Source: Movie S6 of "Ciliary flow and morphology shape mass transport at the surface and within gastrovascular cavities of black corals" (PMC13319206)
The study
The authors compare two black corals (antipatharians) of contrasting shape, the unbranched, whip-like Stichopathes sp. and the bushy Antipathella wollastoni, using videography, particle-tracking flow imaging and oxygen measurements to study how body form and surface cilia relate to exchange with seawater.

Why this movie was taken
It is the prey-feeding recording, made with Stichopathes sp. and Artemia (brine shrimp). Fragments were collected at 73 m depth off Gran Canaria and kept in aquaria at 19 °C. Polyps sit on one side of the stem; each has a mouth surrounded by six tentacles, the two sagittal ones longer than the four lateral ones. It is a single-panel colour close-up of living polyps; no stain, marker or inhibitor is mentioned for it. The authors added numbered text captions to parts of the movie. Frame interval, playback speed, magnification and scale are not stated; many frames in the file are repeats.

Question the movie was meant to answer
How do the polyps, their tentacles and mouths behave when Artemia are present, and what happens to the Artemia?

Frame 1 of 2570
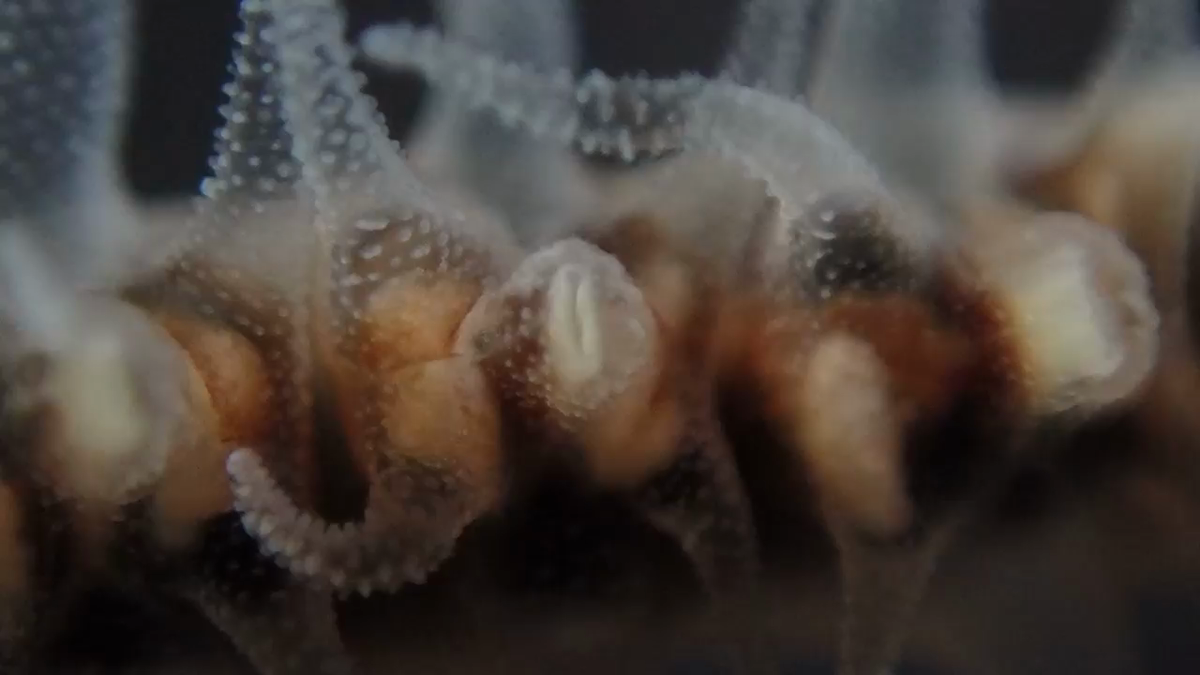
The Stichopathes colony is a row of linked polyps on one side of a skeletal stem, each able to catch and swallow food for itself. Every polyp carries six tentacles around a mouth raised on an oral cone. The wart-like bumps studding the tentacles are probably clusters of stinging cells, as in other antipatharians, where nematocysts and spirocysts hold and subdue zooplankton. Muscle then bends the tentacle to the mouth, and cilia and mucus help carry food through the pharynx into the gastric cavity, where digestion begins. Adding Artemia tests that sequence: whether contact triggers capture, how tentacles and mouths coordinate, and whether the prey is swallowed.

The polyps are now expanded and look ready to feed. Several tentacles reach into the water with their bumps spread apart, while one below is curled with its bumps crowded together, so that tentacle is probably partly contracted. The central mouth is pressed into a narrow slit between two thick pale lips, and no prey can be recognised there or on the tentacles. The dense pigmented bulges around the oral cones are probably body wall or gut tissue; whether they hold earlier food cannot be told. One still frame cannot show whether the curled tentacle is responding to prey or moving spontaneously.

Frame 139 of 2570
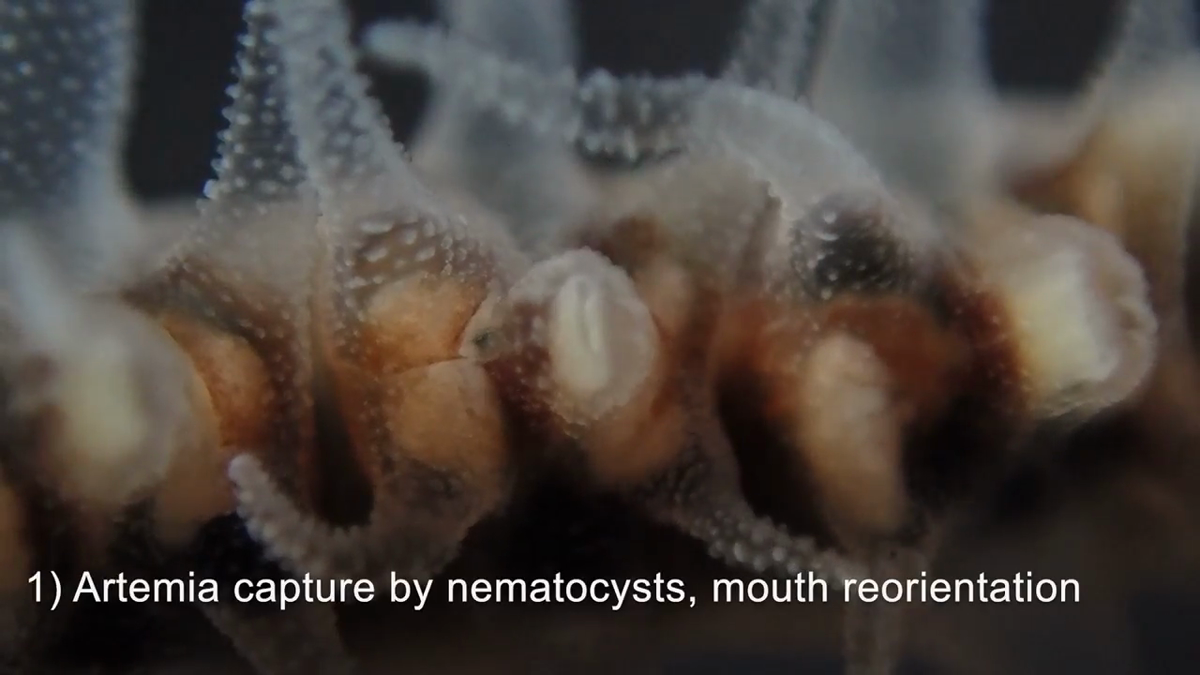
One lower tentacle of the central polyp has caught prey and contracted, while most other tentacles hold their posture, so the response is local rather than a colony-wide withdrawal. For most of the interval it hung down with its tip out of view; then, late and quickly, it bent up toward the neighbouring polyp's tentacle and its bumps bunched together. Its tip arrives with a small, translucent, rounded body bearing a dark speck, very probably the Artemia with its eye. Contraction of longitudinal muscle in the tentacle wall, stronger on one side, would explain both the shortening and the bend.

The strike itself happened beyond the field of view, so its trigger is inferred. The authors' caption credits nematocysts, whose discharge cannot be seen here. In a sea anemone, touch fires nematocytes only when prey chemicals are also present (PMC7250568), and the tethered animal riding at the tip fits such a capture. The mouth reorientation they announce has barely begun, if at all: the central cone looks slightly altered, but its lips remain closed. The tentacle that was already curled stays curled, so its posture probably isn't a response to this contact.

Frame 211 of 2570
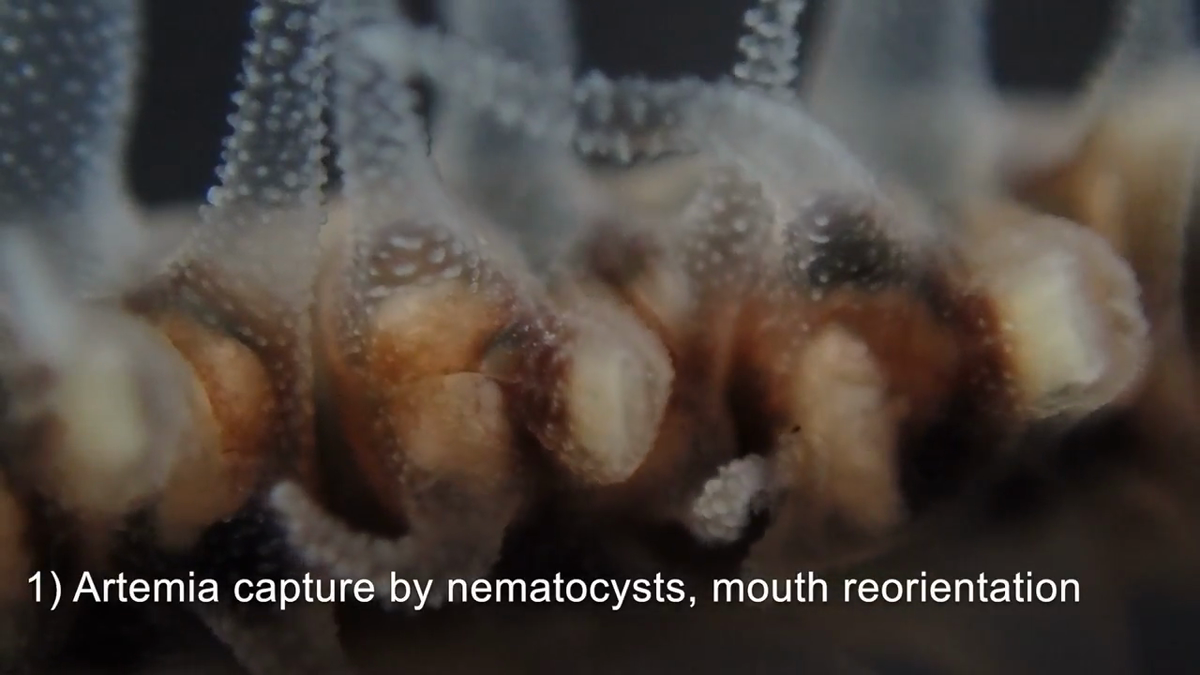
The central polyp is now bringing mouth and food together from both sides. Its oral cone bends steadily down toward the contracting tentacle, so the mouth that faced us is seen obliquely, while the tentacle shortens into a tight knot of crowded bumps and curls up toward it. The cone starts turning while the tentacle is still outstretched, so direct touch by the tentacle isn't needed. A signal through the nerve net, or chemicals leaking from wounded prey, could direct uneven muscle contraction in the cone wall.

The translucent body with its dark speck stays just beyond the tentacle tip and is carried with it toward the mouth, as expected for a tethered Artemia, although nematocyst discharge remains unseen. The lips show no clear opening, so swallowing hasn't begun. Others now respond too: an upper tentacle comes into view with crowded bumps, and late in the interval the neighbour's hanging lower tentacle draws up into a broad, translucent stub directly beneath the prey. Neighbouring mouths barely move, so turning the mouth remains the central polyp's response.

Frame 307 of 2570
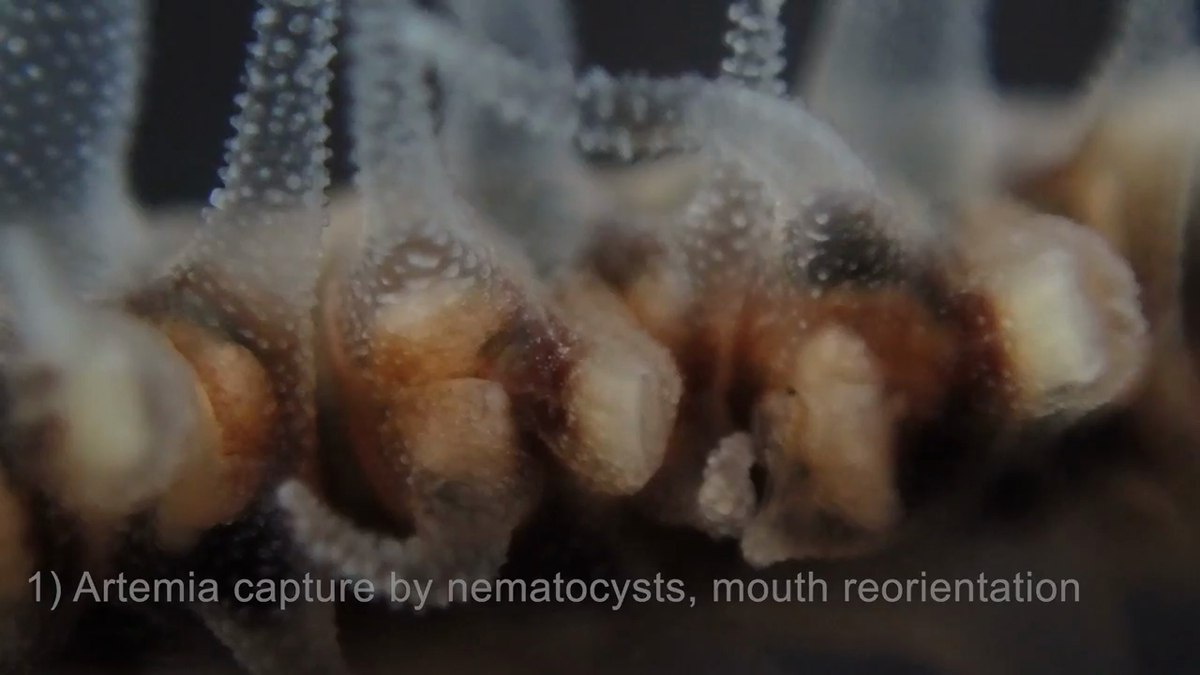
The central polyp is still closing the gap between mouth and prey, but more slowly. Its oral cone leans a little further toward the tentacle, while the knotted tentacle swings upright and the prey rises to about the level of the mouth. The animal can now be made out: a dark speck at one end, probably an eye, a golden streak behind it, probably the gut, and translucent appendages that change position continually while the speck jerks back and forth. The Artemia is therefore probably still alive and struggling, held but not fully paralysed, which would also explain why it rises somewhat more than the knot.

The adjacent polyp stays involved: the lower tentacle that had begun to shorten pulls in further, its rounded stump settling just below the prey. Direct contact or chemicals from the prey could drive that contraction, as could a signal passing between polyps; the frames cannot separate these. Its oral cone shows no matching turn. The central mouth remains a closed slit with a clear gap to the prey, so reorientation precedes both contact and ingestion.

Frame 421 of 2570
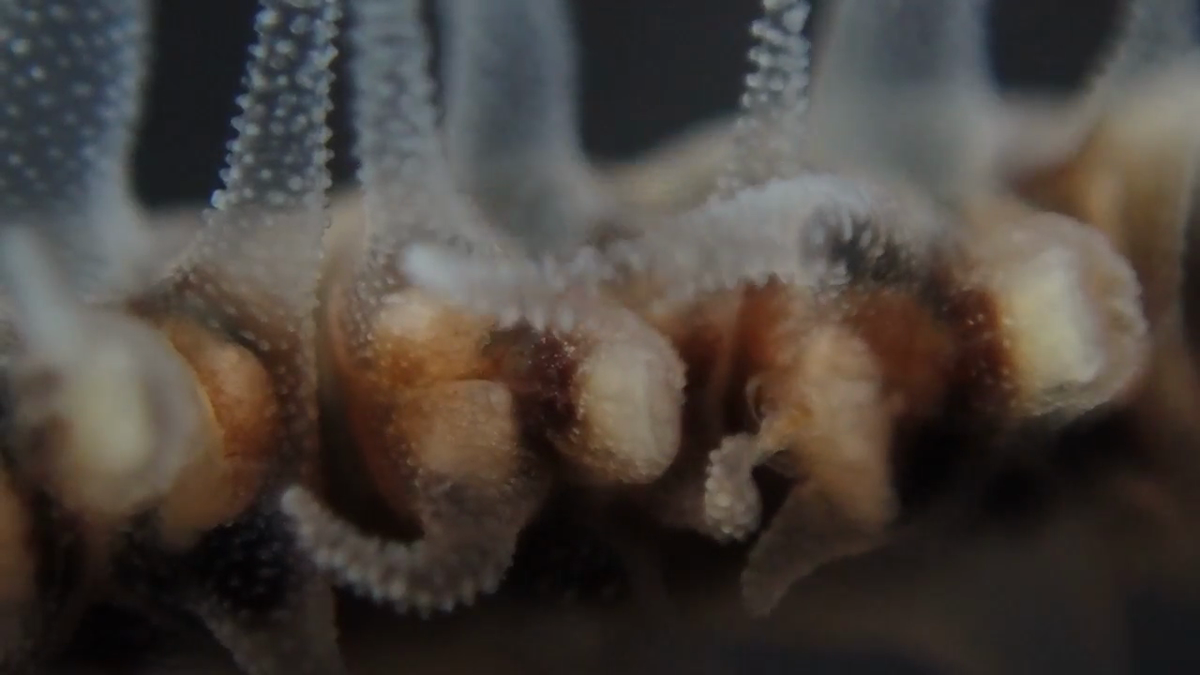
The captured animal turns over while still fastened to the tentacle, and the feeding response spreads further into the adjacent polyp. After an initial lull the dark speck swings out of view and fine golden strands stretch from the prey's golden body straight to the tip of the knotted tentacle. They are probably limbs or body drawn out against the attachment, and make it clearer that this tentacle holds the prey. The body also overlaps the neighbour's tissue, but whether it touches or merely lies in front cannot be told.

Then, late and quickly, the neighbour's arched upper tentacle swings down and lies across the base of the central oral cone, its bumps crowded along its edges. Contraction on one side of the tentacle would explain this bend. It follows the prey's turn, so touch, chemicals leaking from the prey or a signal crossing the shared tissue could recruit it, though a spontaneous sweep is possible. The neighbour's stumpy lower tentacle does the opposite, lengthening into a drooping taper, so individual tentacles evidently act independently. The central mouth neither opens clearly nor touches the prey.

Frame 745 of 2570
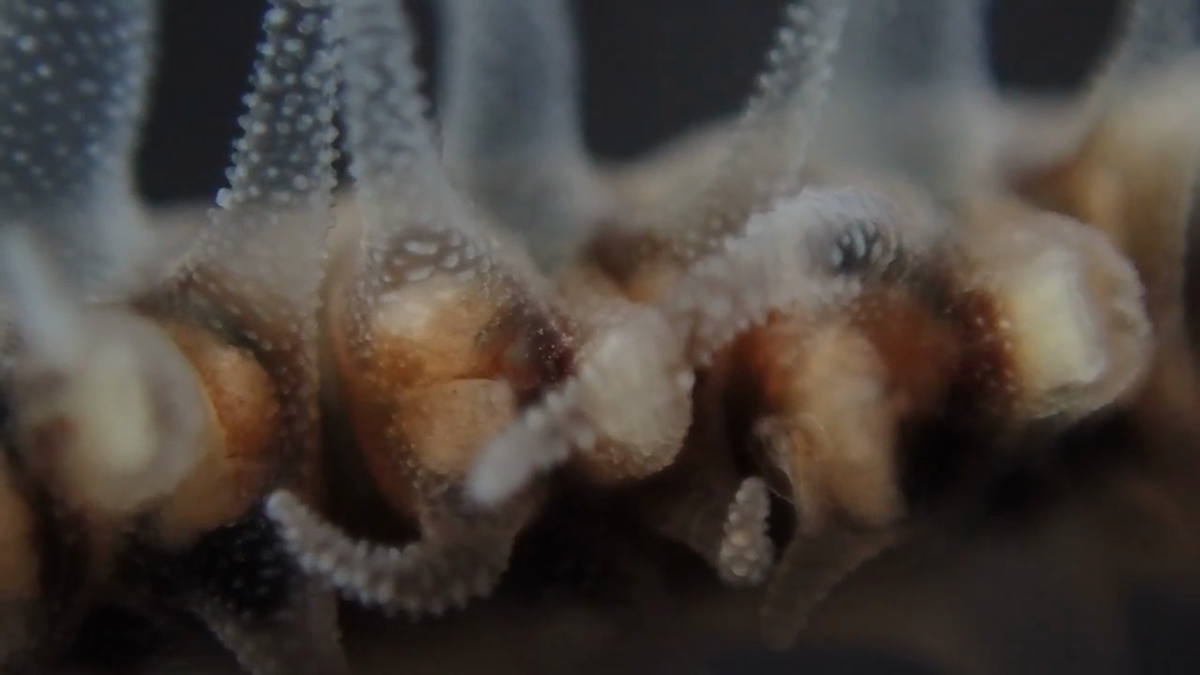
The neighbouring polyp is now working actively around the catch, while the central polyp waits without swallowing. The neighbour's upper tentacle sweeps quickly down past the central mouth until it lies alongside the prey and the knotted tentacle, stays there for much of the interval, then swings back and comes to rest across the central oral cone. Alternating contraction of longitudinal muscle on opposite sides would produce this sweep. Its pause beside the prey suggests a response to touch or prey chemicals, making a purely spontaneous swing less likely, though it carries no visible food away.

The central polyp's tentacle keeps its hold. A fine bright line, either a tether or the thin edge of a translucent prey appendage, joins its tip to the Artemia through most of the interval and is still there after the neighbour's tentacle has left. The prey keeps changing shape between one moment and the next while the polyp tissue around it stays still, so it is probably moving its own limbs. The central cone stays turned toward it, but its lips, now partly covered, show no clear opening.

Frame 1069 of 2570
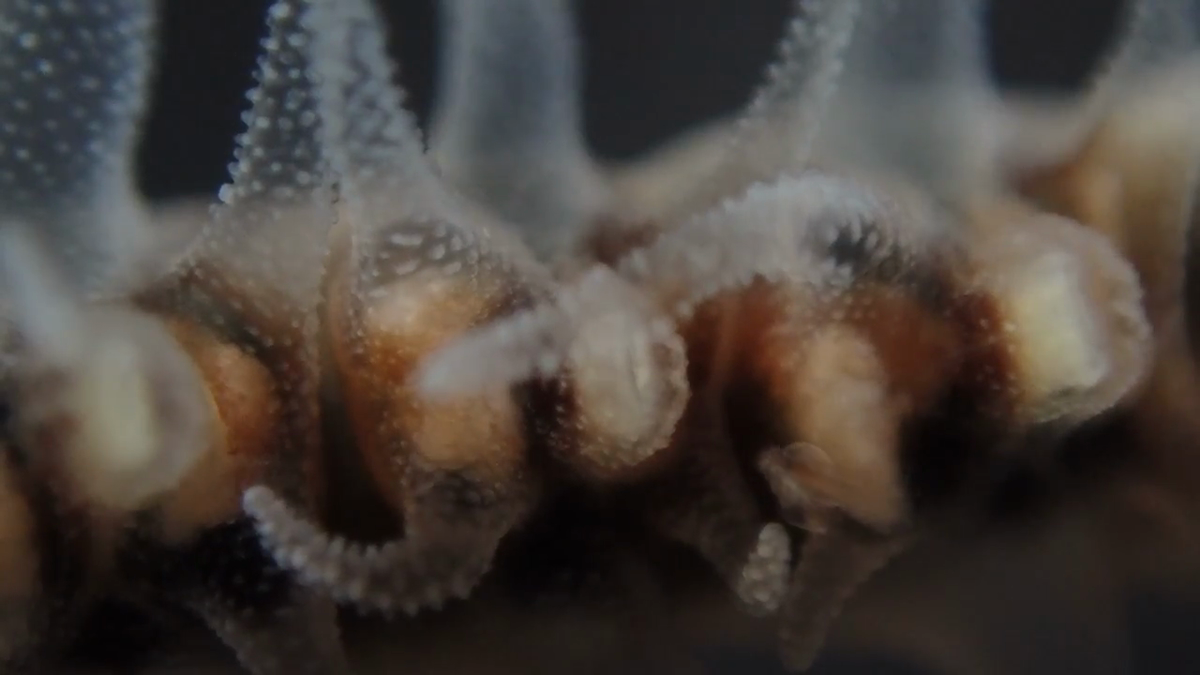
The central polyp is still holding off ingestion, and its oral cone is changing aim rather than closing on the prey. The cone lifts slightly and turns, mostly early in the interval, so the lip slit comes back into view on the side facing the neighbour. Small translucent hollows also show in the cone wall beside the slit, before any food has entered. Uneven contraction or relaxation of cone muscle could turn it, either as a search toward prey chemicals or as a partial return from the earlier downward bend. The lips remain closed. The neighbour's tentacle, still lying across the cone, swings up and away from the prey at the same time and then slows, so it is not pushing food to this mouth.

The Artemia turns early until its rounded, translucent end faces the central polyp and its golden part overlaps the neighbour. It keeps moving throughout: its appendages spread and fold again and again while the cone and the neighbour's body hardly change, so it is very probably alive. The knotted tentacle sinks slightly, yet its tip still meets the thin edge of the prey's lower appendage.

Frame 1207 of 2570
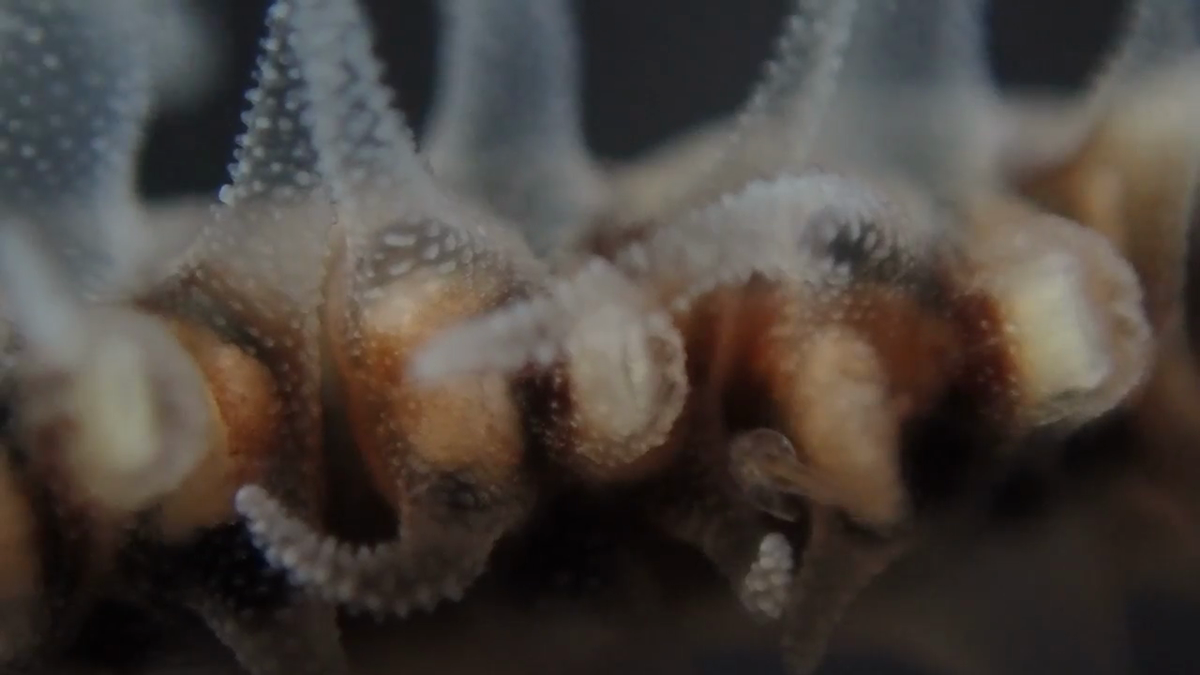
The Artemia is coming free of the tentacle that caught it, although no mouth has yet taken it. Its lower, thin-edged appendage, which had rested against the knotted tentacle's tip, separates to leave a clear gap as the tentacle sinks slowly and the animal drifts toward the central polyp's side late in the interval. Its rounded end then lies below the central oral cone, toward the neighbour, while its tapering golden part still overlaps the neighbour, where it may remain attached.

The knotted tentacle moves the opposite way during this drift and the tentacle across the cone stays still, so no visible tentacle stroke delivers the prey. The animal's outline keeps changing as appendages spread and fold, so it is probably alive and could be shifting itself; water flow, surface cilia or a pull on an unseen mucus strand could do the same. The central lip slit shows no definite opening, and a clear gap to the prey remains. Restraint evidently lasts well beyond the first tentacle response, without yet committing the mouth to swallowing.

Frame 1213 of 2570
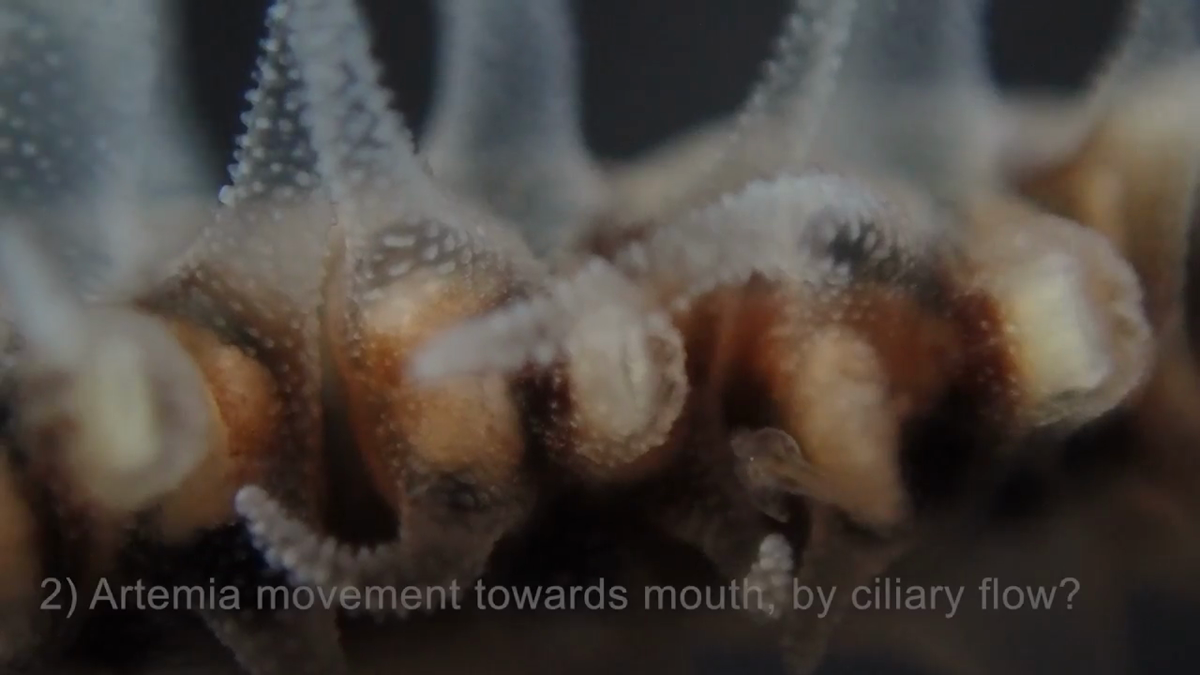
The central polyp still has its prey close by without swallowing. Over this very short interval the Artemia, the knotted tentacle and the oral cone almost hold their positions: the prey's rounded end stays below the cone, its golden part still overlaps the neighbour's body, and the lips remain a closed slit. The only clear movement is far from the food, where an out-of-focus tentacle swings abruptly into view beside a tall tentacle beyond the neighbouring polyp on the side away from the prey. At that distance it is probably a spontaneous bend or sway in the water rather than food handling.

The authors' new caption asks whether ciliary flow moves Artemia to the mouth. Beating surface cilia could carry prey, with or without mucus, and that would fit the earlier drift without a tentacle stroke. But cilia cannot be seen here, and the animal was moving its own limbs until now, so its struggling is a real alternative. Steady travel mouthward with tentacles and prey limbs both still would favour cilia, though ambient flow would need excluding.

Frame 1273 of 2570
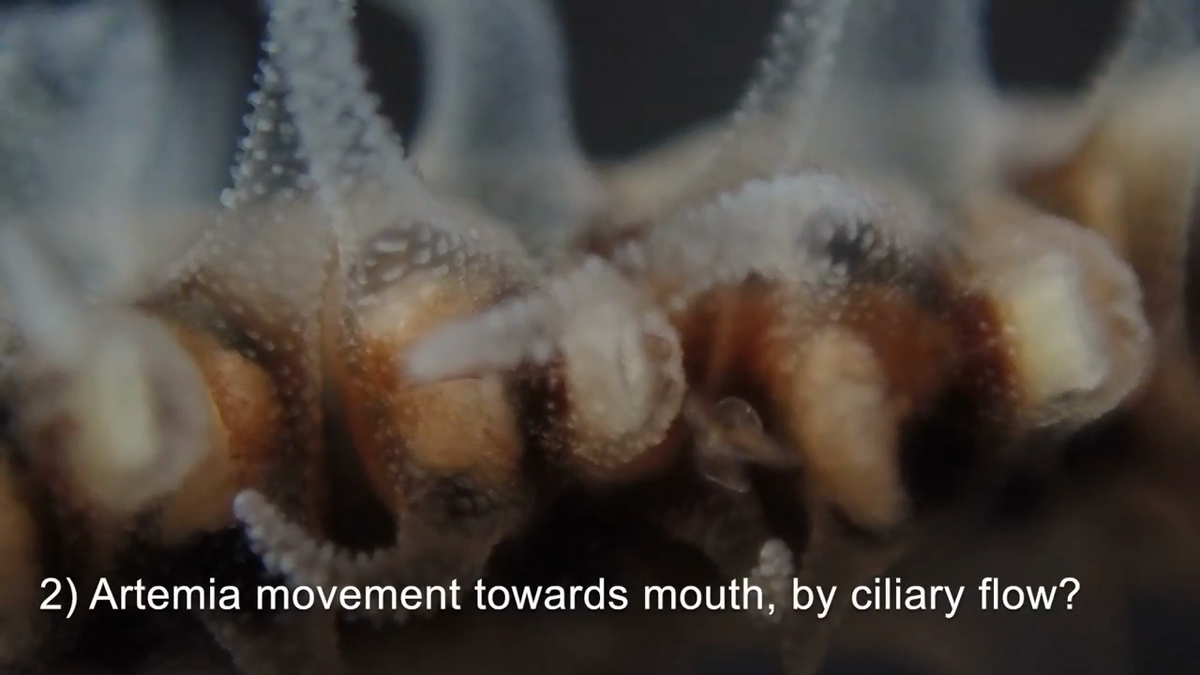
The catch is now moving toward the central polyp's mouth while no tentacle visibly pushes it. The Artemia advances and turns as it goes, ending close beside the lower flank of the central oral cone, with a translucent part of it reaching, or nearly reaching, the cone's edge. Its tapering golden part, which overlapped the neighbour's body, now reaches little beyond that body's edge, so any attachment there has probably loosened.

The knotted tentacle sinks slightly away from the mouth as the prey leaves, so it is neither pushing nor towing it, and the tentacle across the cone and the cone itself stay nearly in place. This keeps transport by surface cilia, perhaps with mucus, plausible, as the authors ask. It isn't proof: the animal's appendages are still changing position, so it may be propelling itself, and an unseen strand from the cone could be pulling. A blurred tentacle farther along also sweeps sideways late on, but most others hold still, so a strong general current is less likely, though a local one could remain. The lips stay a closed slit, and the prey is beside the cone rather than at its opening, so arrival precedes any visible swallowing.

